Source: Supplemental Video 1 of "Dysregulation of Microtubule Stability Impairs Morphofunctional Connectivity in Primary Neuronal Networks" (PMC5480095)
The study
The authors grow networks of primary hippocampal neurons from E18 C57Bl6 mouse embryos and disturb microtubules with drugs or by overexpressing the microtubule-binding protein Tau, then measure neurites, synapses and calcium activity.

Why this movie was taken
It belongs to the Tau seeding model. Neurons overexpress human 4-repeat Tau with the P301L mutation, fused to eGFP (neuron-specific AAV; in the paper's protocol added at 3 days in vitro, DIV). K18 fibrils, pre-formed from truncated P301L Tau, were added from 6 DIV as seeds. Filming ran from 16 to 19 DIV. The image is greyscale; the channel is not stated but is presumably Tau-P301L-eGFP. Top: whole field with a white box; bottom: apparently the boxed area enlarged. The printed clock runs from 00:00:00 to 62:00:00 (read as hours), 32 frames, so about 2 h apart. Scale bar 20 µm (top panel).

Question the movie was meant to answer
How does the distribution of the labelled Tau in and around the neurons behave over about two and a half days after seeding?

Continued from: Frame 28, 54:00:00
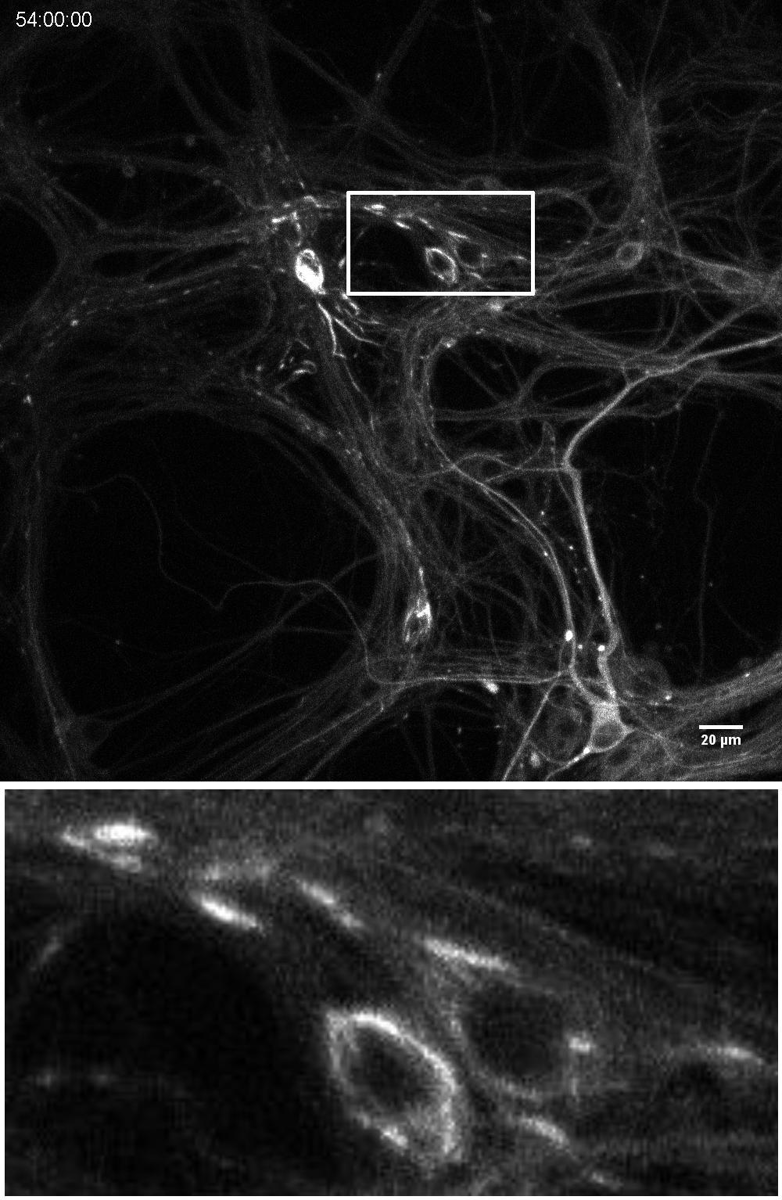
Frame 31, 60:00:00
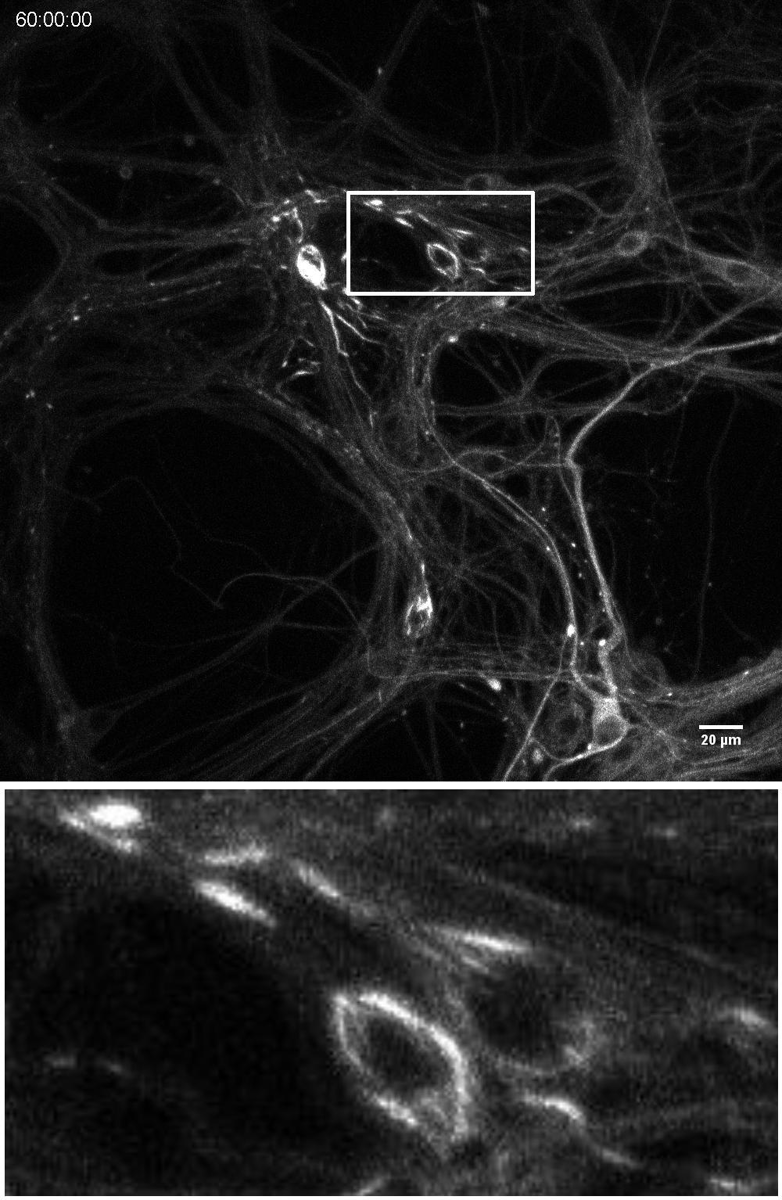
The larger neuron of the enlarged pair is joining scattered Tau accumulations into a partial perinuclear network. The spot on its side away from the smaller neuron gives way by 56 h to a patchy curve, and by 58–60 h an arc of Tau follows that side and the soma base around the dark nucleus. A second, thinner strand diverges from the outer-flank streak by 58 h and persists. Branching or unbundling of Tau assemblies could produce this fork, but a crossing process could too.

In the neurites, the weak patch sharpens into a thin rod beside an existing one, which itself lengthens slightly. Rows of rods in the fine axons beyond the tangled neuron also become more numerous and stay in place. Several deposits maturing where they arose supports local recruitment of Tau-P301L rather than delivery of finished aggregates.

The smaller neuron's ring stays intact, with a blunt apex and a sharp corner where its two arms meet. The tangled neuron keeps its dense Tau, and the strongly labelled neuron's soma remains without a tangle.

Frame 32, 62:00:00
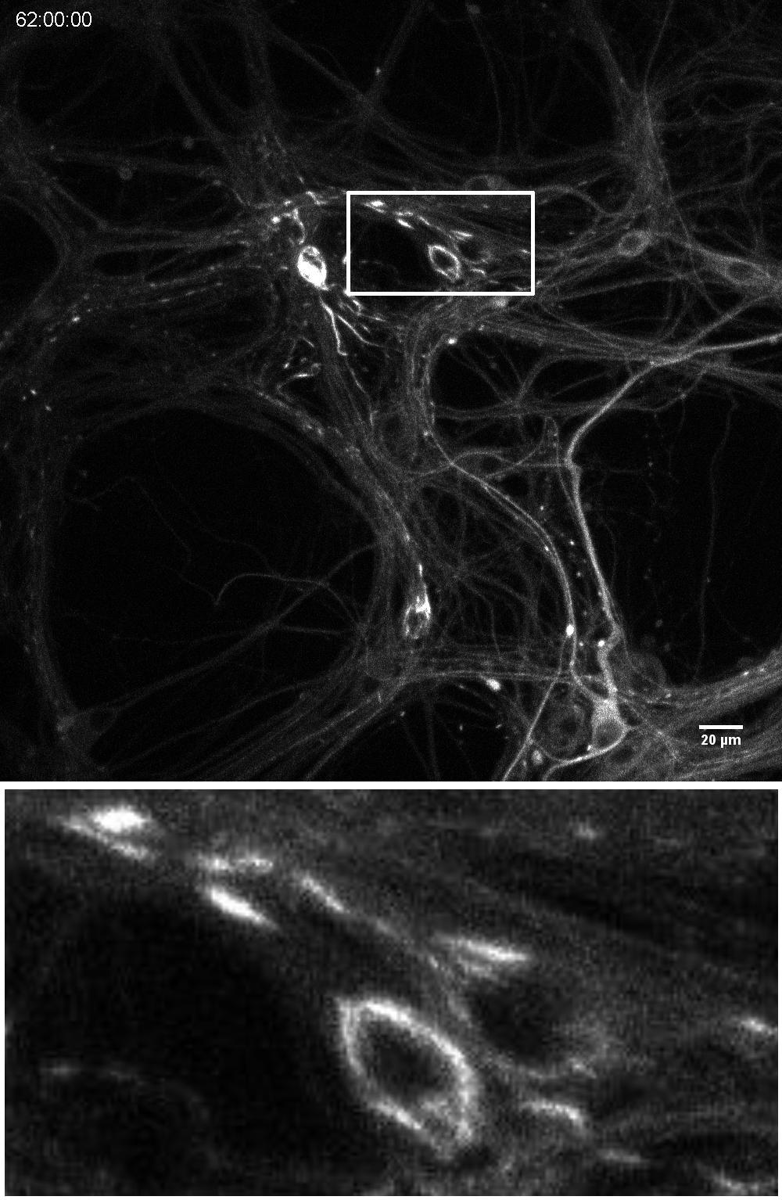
The Tau accumulations are mostly holding in place over these last two hours. The smaller neuron's ring persists around a dark nucleus; its weaker arm looks broader and meets the other at the apex. The network as a whole stays sharp, so a small local tilt of the soma may contribute. The larger neuron keeps its outer-flank streak and fork, but its arc dims and blurs, so the partial network I described at 60 h remains tentative. One neurite rod now looks like two segments, more likely uneven Tau or local movement than breakage in a single frame.

Across the movie, Tau-P301L moves from smooth cytoplasm into lasting perinuclear and neuritic assemblies, clearly in the smaller neuron and the distant one, and later, more weakly, in the larger neighbour. Fine axons gain rows of rods as well. That fits seeded recruitment of soluble Tau, but transfer between cells is not shown. The tangled neuron did not just keep its Tau but gained at least half as much again, while the strongly labelled neuron brightened yet still has a smooth soma, so expression level alone does not predict a tangle.

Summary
Tau normally exchanges between microtubules and cytosol. K18 seeds can template Tau-P301L into lasting aggregates, and these neurons behave as that model predicts. At 0 h one neuron already holds tangled perinuclear Tau with threads beside it; it gains at least half as much signal again by 62 h. Most others start smooth. In the enlarged pair, the smaller neuron forms a streak on one flank at 10–14 h, a V by 20–22 h, a nearly closed rim by 30 h and a ring that lasts to 62 h, always around a dark nucleus. Its larger neighbour gains a flank streak from about 30 h, clear by 36 h, and a tentative partial rim by 54–60 h. A distant neuron, fairly even at 0 h, is patchy by 18–22 h and bright by 38 h. That makes four neurons, the number the authors report. In neurites, single spots become several, some lengthen into anchored rods, and fine axons beyond the tangled neuron turn from smooth to rows of rods after about 42 h. The strongly labelled neuron has growing puncta beside its dendrites, probably on crossing axons, but keeps a smooth soma. No accumulation in these cells visibly clears.

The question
Labelled Tau, presumably Tau-P301L-eGFP, changes from smooth filling to persistent perinuclear and neuritic accumulations in some neurons, while others stay diffuse. The movie answers the distribution question clearly: compare 0, 22, 38, 54 and 62 h. The smaller neuron and the distant one are the firmest cases; the larger neighbour's rim is less certain because it is faint and changes between frames. The movie only partly answers why. The staggered onset fits seeded recruitment, and in primary neurons expressing P301S Tau seeded aggregates double in about a day [PMC7614924]. But without unseeded neurons, visible seeds or a fibril-specific marker, the movie cannot prove that seeds caused it, that the Tau is fibrillar or that it passed between cells. Other work differs on the control: unseeded human neurons with Tau-P301L did not aggregate [PMC4697850], while unseeded mouse P301S neurons formed small aggregates [PMC7614924].

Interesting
The larger neuron's nuclear Tau signal falls by about a third as its accumulations brighten, mostly after 42 h. Aggregates may be draining its soluble pool, which could leave less Tau for microtubules. General bleaching is unlikely, since the field as a whole and the strongly labelled neuron end brighter than they began. Confidence is low: its cytoplasm does not measurably dim, the smaller neuron's nucleus does not either, and one optical section cannot exclude movement. Z-stacks with calibrated total intensity and photobleaching recovery would test this.

The smaller neuron's Tau builds from one flank into a ring. Fibrils may grow and bend around the nucleus, or follow a microtubule or intermediate-filament cage. The sequence is clear and its cause is not. Imaging with a live microtubule dye, then amyloid dye and electron microscopy, would separate these.

The strongly labelled neuron forms no somatic tangle in 62 h, although its soma brightens by about 40%. Seed uptake or clearance may limit conversion more than Tau supply. Confidence is moderate for the observation but low for the cause, from one cell. Labelled seeds, tracked against expression and lysosomal markers across many neurons, would test it.

